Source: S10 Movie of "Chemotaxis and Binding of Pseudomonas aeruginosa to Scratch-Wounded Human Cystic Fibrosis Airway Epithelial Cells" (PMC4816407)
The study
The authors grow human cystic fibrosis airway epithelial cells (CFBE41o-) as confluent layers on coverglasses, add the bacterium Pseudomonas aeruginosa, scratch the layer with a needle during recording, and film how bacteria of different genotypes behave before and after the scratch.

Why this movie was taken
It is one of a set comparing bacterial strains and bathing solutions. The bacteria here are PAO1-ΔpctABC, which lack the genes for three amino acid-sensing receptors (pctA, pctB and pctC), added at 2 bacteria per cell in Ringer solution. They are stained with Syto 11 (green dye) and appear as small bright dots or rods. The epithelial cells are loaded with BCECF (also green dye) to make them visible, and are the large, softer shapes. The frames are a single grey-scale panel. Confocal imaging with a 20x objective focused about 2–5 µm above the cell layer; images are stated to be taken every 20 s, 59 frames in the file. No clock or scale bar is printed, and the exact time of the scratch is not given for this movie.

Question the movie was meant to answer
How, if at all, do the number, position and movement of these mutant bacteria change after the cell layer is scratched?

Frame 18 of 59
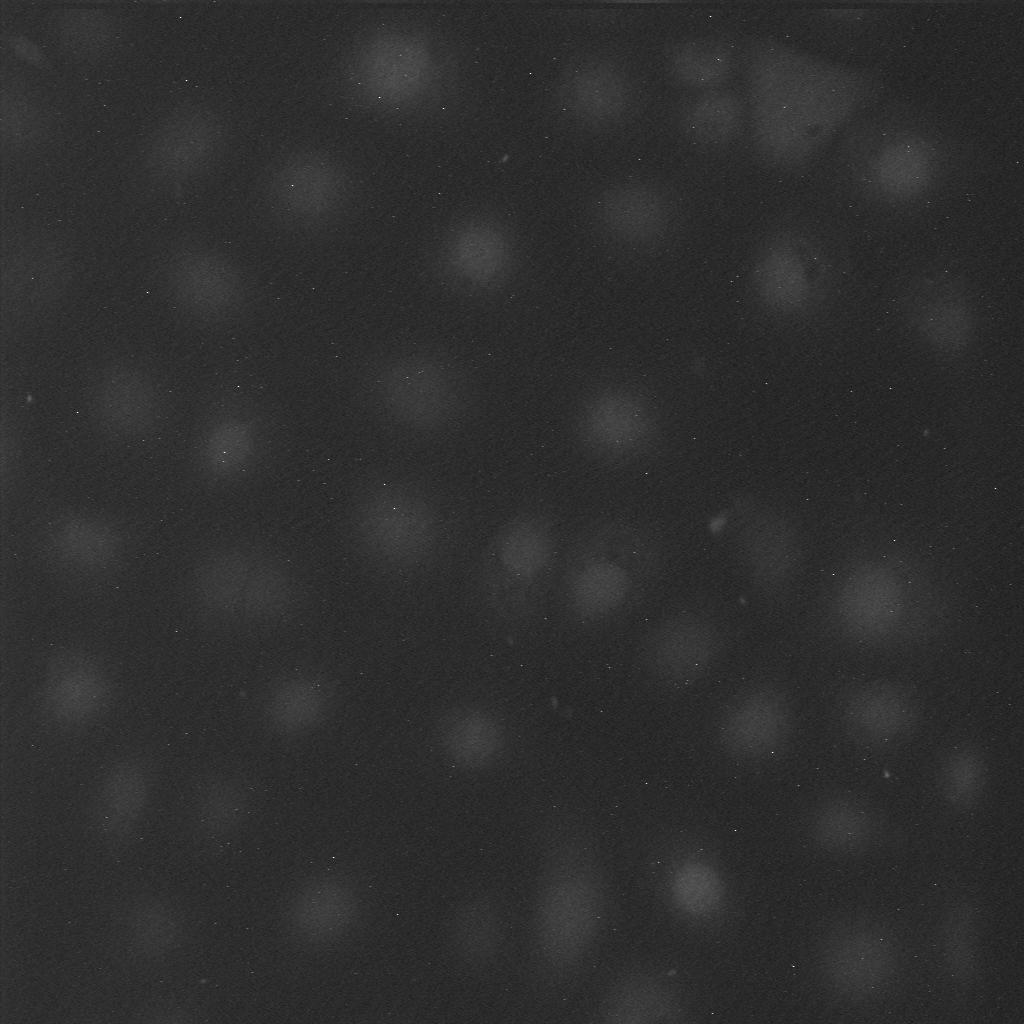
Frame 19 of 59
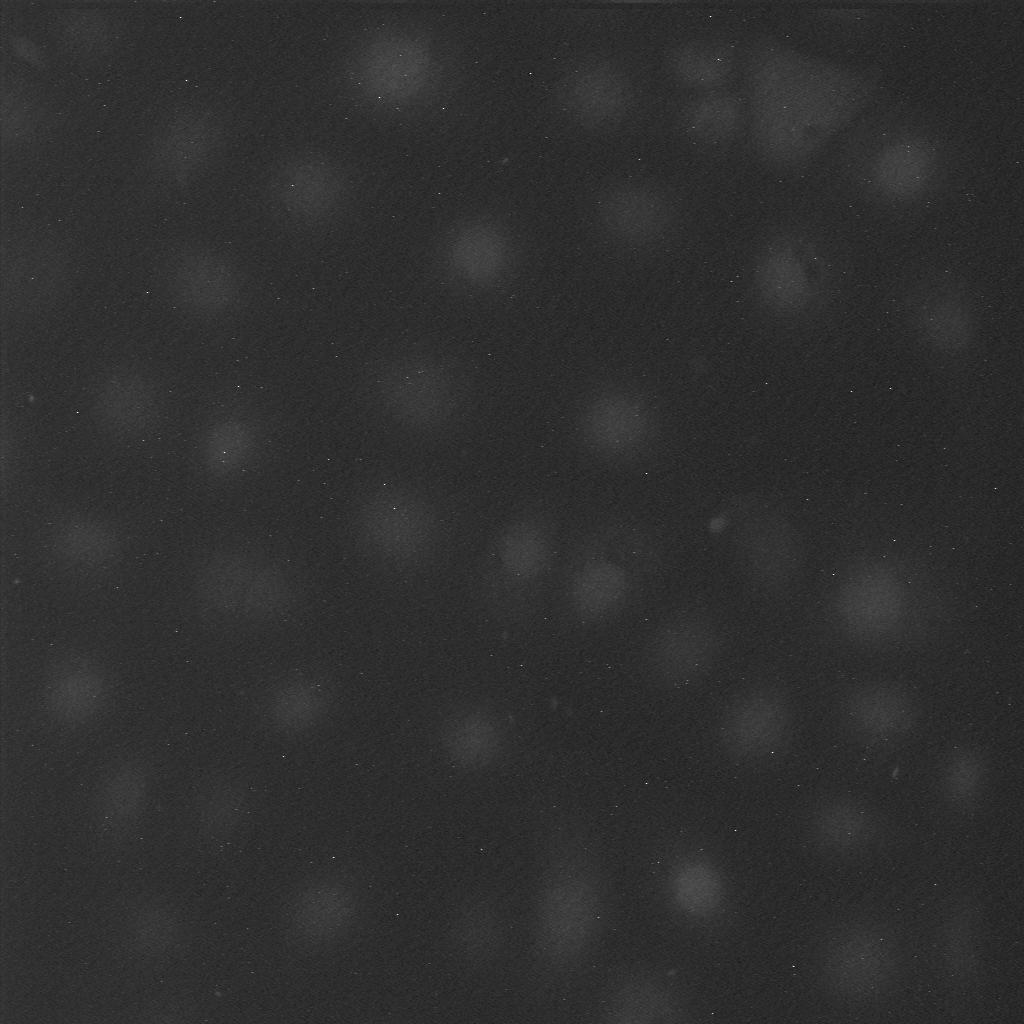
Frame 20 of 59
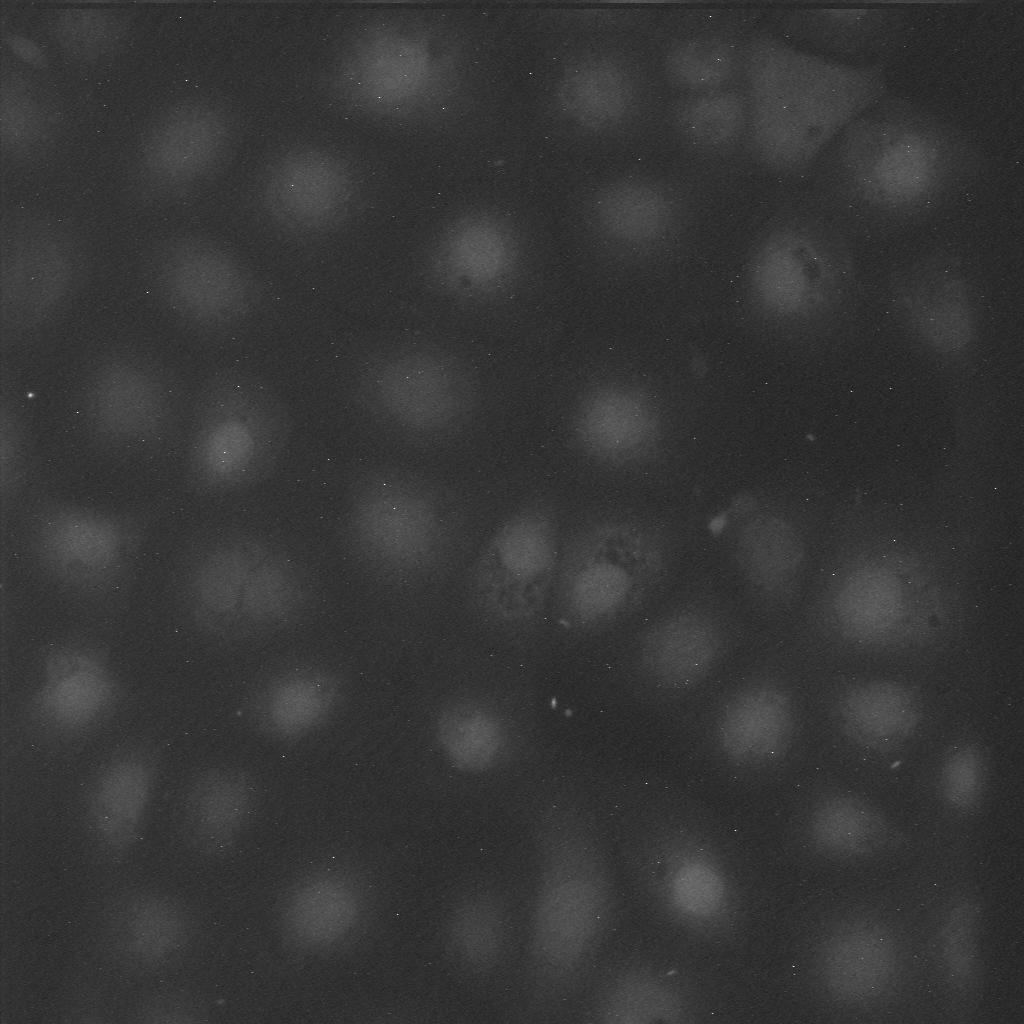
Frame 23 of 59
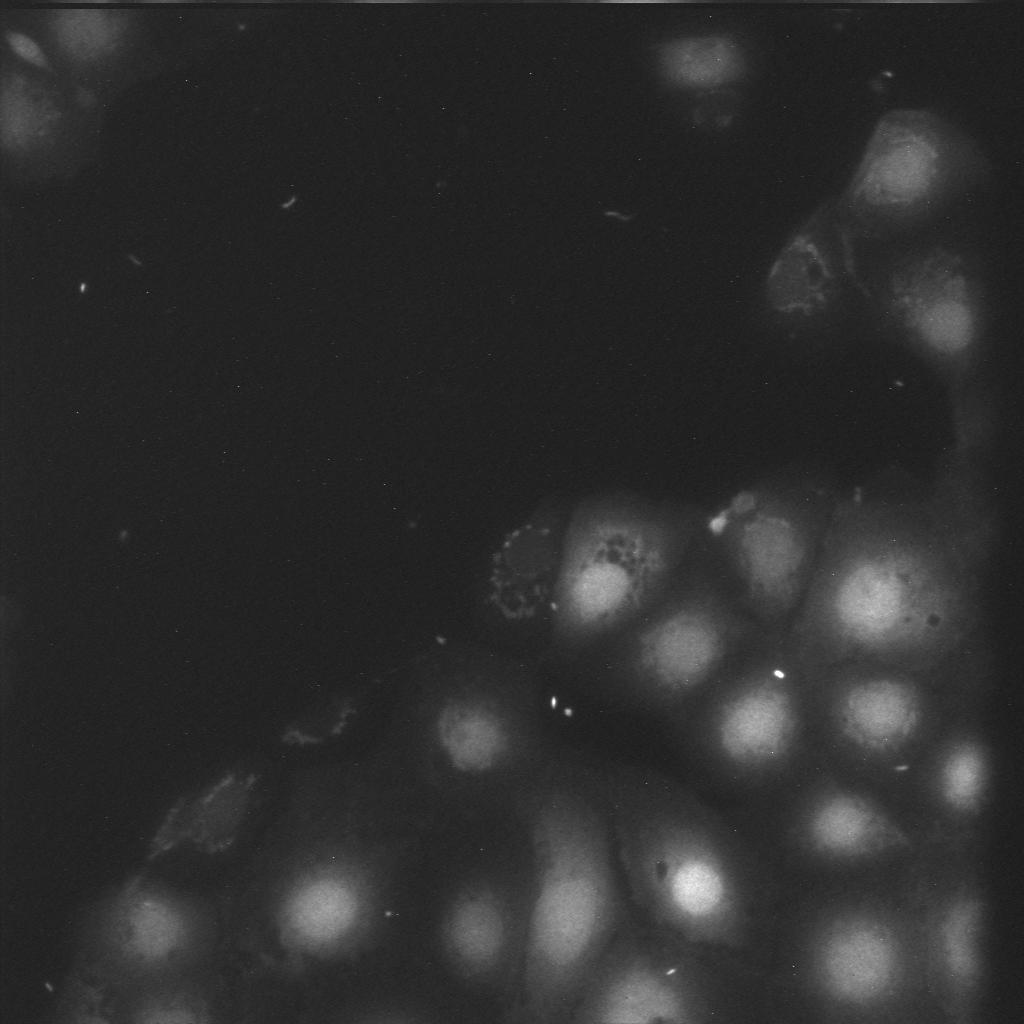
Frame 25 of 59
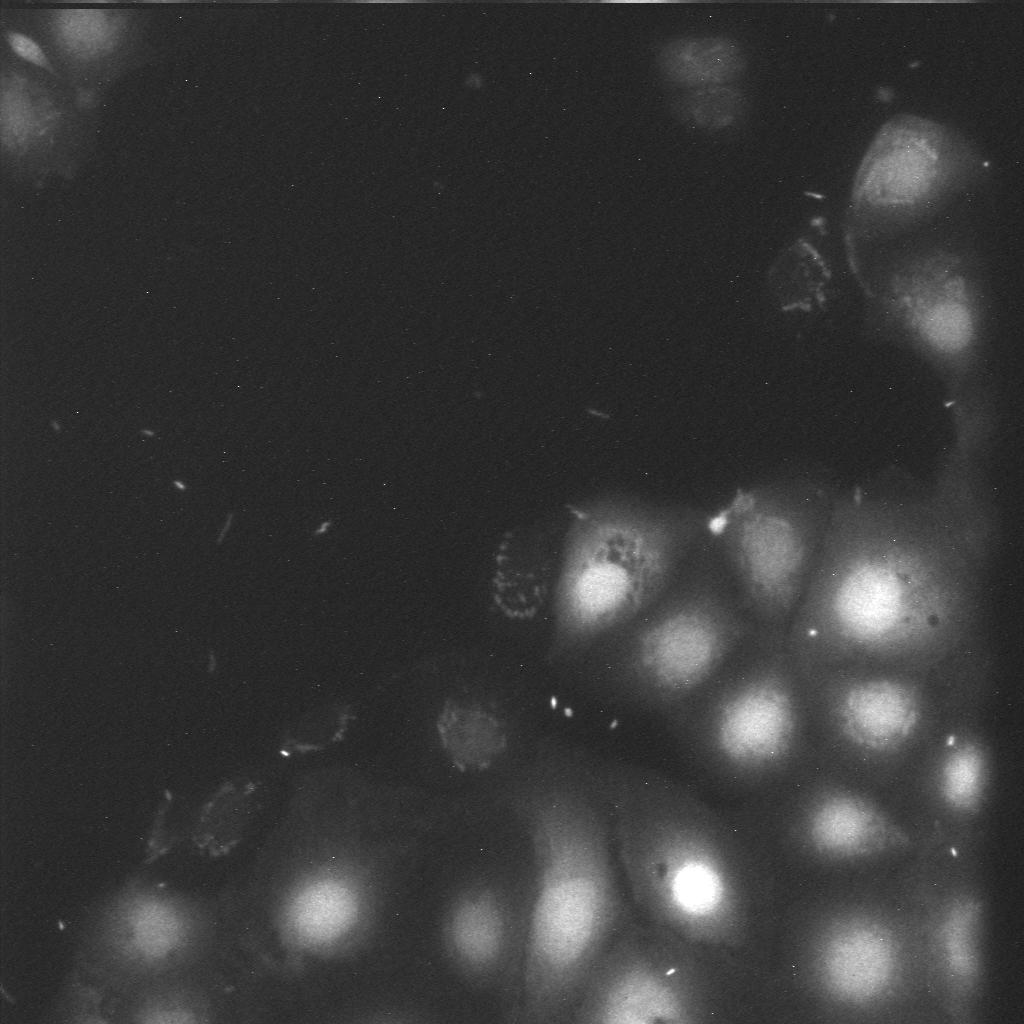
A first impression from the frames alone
The scratch changes how the mutants move, although they do not gather: slow compact dots give way to streaked, curved, unmatched swimmers. Seen: before the scratch most bacteria are compact dots, and those that can be matched creep about a body length per frame. For about four minutes afterwards, many are streaks or bent lines and few can be matched. A few curved streaks also appear over intact cells (frames 35, 42), so faster motion is not limited to bare glass. Inference: material from torn cells may energise swimming (chemokinesis) in bacteria starved in Ringer without guiding them, so speeding up would not need PctABC while accumulation would. Needle stirring, greater free depth over bare glass, and a darker background that reveals faint fast cells are serious alternatives.

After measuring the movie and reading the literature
Mutant bacteria leave longer streaks after the scratch
In one movie, long streaks made up 30 of 109 moving receptor-lacking bacteria soon after the cell layer was scratched, against 2 of 26 before, but the cause is untested: more or different swimmers in view, a new surface, changed lighting and true speeding-up all remain possible.

The claim was that after a scratch, mutants lacking three amino acid receptors change from slow compact dots to streaked, curved swimmers. The decisive tests (speed at fast frame rate, needle without wounding, lysate without scratching) cannot be run, and the non-flagellated control movie lost focus. The pixels support a weaker, purely descriptive version.

The scratch falls between frames 22 and 23. Signal relative to camera hot pixels jumps six-fold there, and frames 4-7 and 14-22 are too dim to compare. Stable noise relative to hot pixels makes longer exposure unlikely (inference). Over the future wound, 2 of 26 mobile detections in nine usable frames were at least 16 px long, against 30 of 109 in frames 23-35 (p=0.039, uncorrected). The brightness-matched late frames gave 26 of 125 (p=0.17), and at 12 px the fraction did not change (p=0.27 and 0.8). Streaks per frame rose, but so did bacteria per frame, from 2.9 to 8.4. Pasting post-scratch bacteria into usable earlier frames recovered 12-15 of 18 streaks, so darker background is not the whole story. Bacteria with a neighbour at the same place 20 s later fell from 15 of 37 to 9 of 81, near chance, then rose to 21 of 83. Over intact cells, bodies of at least 12 px went from 0 of 14 to 13 of 32; at 16 px the change is not significant. Some streaks and V-shaped paths preceded the scratch.

PAO1 repeats it only in part: over intact cells in S9 but not its wound, and in the wound in S6 with little change over intact cells. In tryptone there is only an early blip, but just 48 of 130 test streaks were detectable there.

My best guess, untested, is that clearing the cells lets more free swimmers cross the focal plane. P. aeruginosa is known to swim faster near glass than host cells (PMC5155295). The intact-cell rise and the unchanged S9 wound count against this. Chemokinesis, known in a coral pathogen (PMC8630044), stays possible; but PAO1 in tryptone does not streak more before scratching, and the Ringer contains glucose, so starvation is doubtful. Needle flow fits poorly with mostly unaligned streaks still present about 12 minutes later.

The source paper calls these mutants unaffected and plots numbers, not motion; its Fig 6G shows a residual rise in number. The change in streaks is unreported, modest, from one movie, and its cause is open.

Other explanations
1. Chemokinesis without PctABC (about 0.18). For: rise over intact cells; S9 intact area similar. Against: PAO1 in tryptone (many amino acids) does not streak more before the scratch (2/103 intact, 0 in wound area); the Ringer has 10 mM glucose, so 'starved' is doubtful; S6 intact change is small and fades. Lysate and fast-imaging tests cannot be run here.
2. Light or detection (about 0.12). For: six-fold jump in signal at the same frame; matched >=16 px test p=0.17. Against: injection test.
3. Residual attraction by other receptors (about 0.10). For: Fig 6G shows roughly 12-fold residual rise (read by eye). Against: no edge gathering evident in the sheets; not measured.
4. Chance or repeated counting of few bacteria (about 0.10): 26 usable pre detections, one movie.
5. Needle flow (about 0.08). For: strongest early. Against: still present about 12 min later; streaks not aligned in the seven early frames with enough streaks (order 0.13-0.57), though 0.85 in frame 38 with only three streaks. The non-flagellated control failed.

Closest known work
Nearest: PMC5155295 (opened). P. aeruginosa swims slower near host cells than near glass (37.8 vs 45.4 um/s) because the mix of slow, curved and fast tracks shifts. Same: species, cells against glass, mix of swimmers. Differs: no wound, endothelial cells, fast tracking, no pct mutant. Left as new: only that streaks also seem commoner over intact cells after a scratch in a pctABC mutant (small counts).
PMC8630044 (opened): Vibrio coralliilyticus swims faster within minutes of coral mucus. Differs: organism, measured speed, no receptor mutant.
PMC7960630 (abstract only): model of chemokinesis with chemotaxis.
PMC4816407 (source, opened): wound swarming reduced in the triple mutant, no motion analysis.

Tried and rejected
A first detector with a global threshold picked up cell texture by the hundred; replaced by local noise thresholds and hot-pixel removal. One script returned nothing and was rewritten. Before removing static objects, wound streaks >=12 px were 7/78 before and 43/114 after; cleaning and excluding dim frames removed the significance at that threshold. Several 'streaks' over intact cells in frames 32-33 and 35 were nuclei, then masked. No speed is given. S13 was meant as the no-flagellum control and failed for focus; its fit for brightness was poorly conditioned in one of the two movies run together. Other movies were not brightness-matched and their static objects were only removed by local templates.

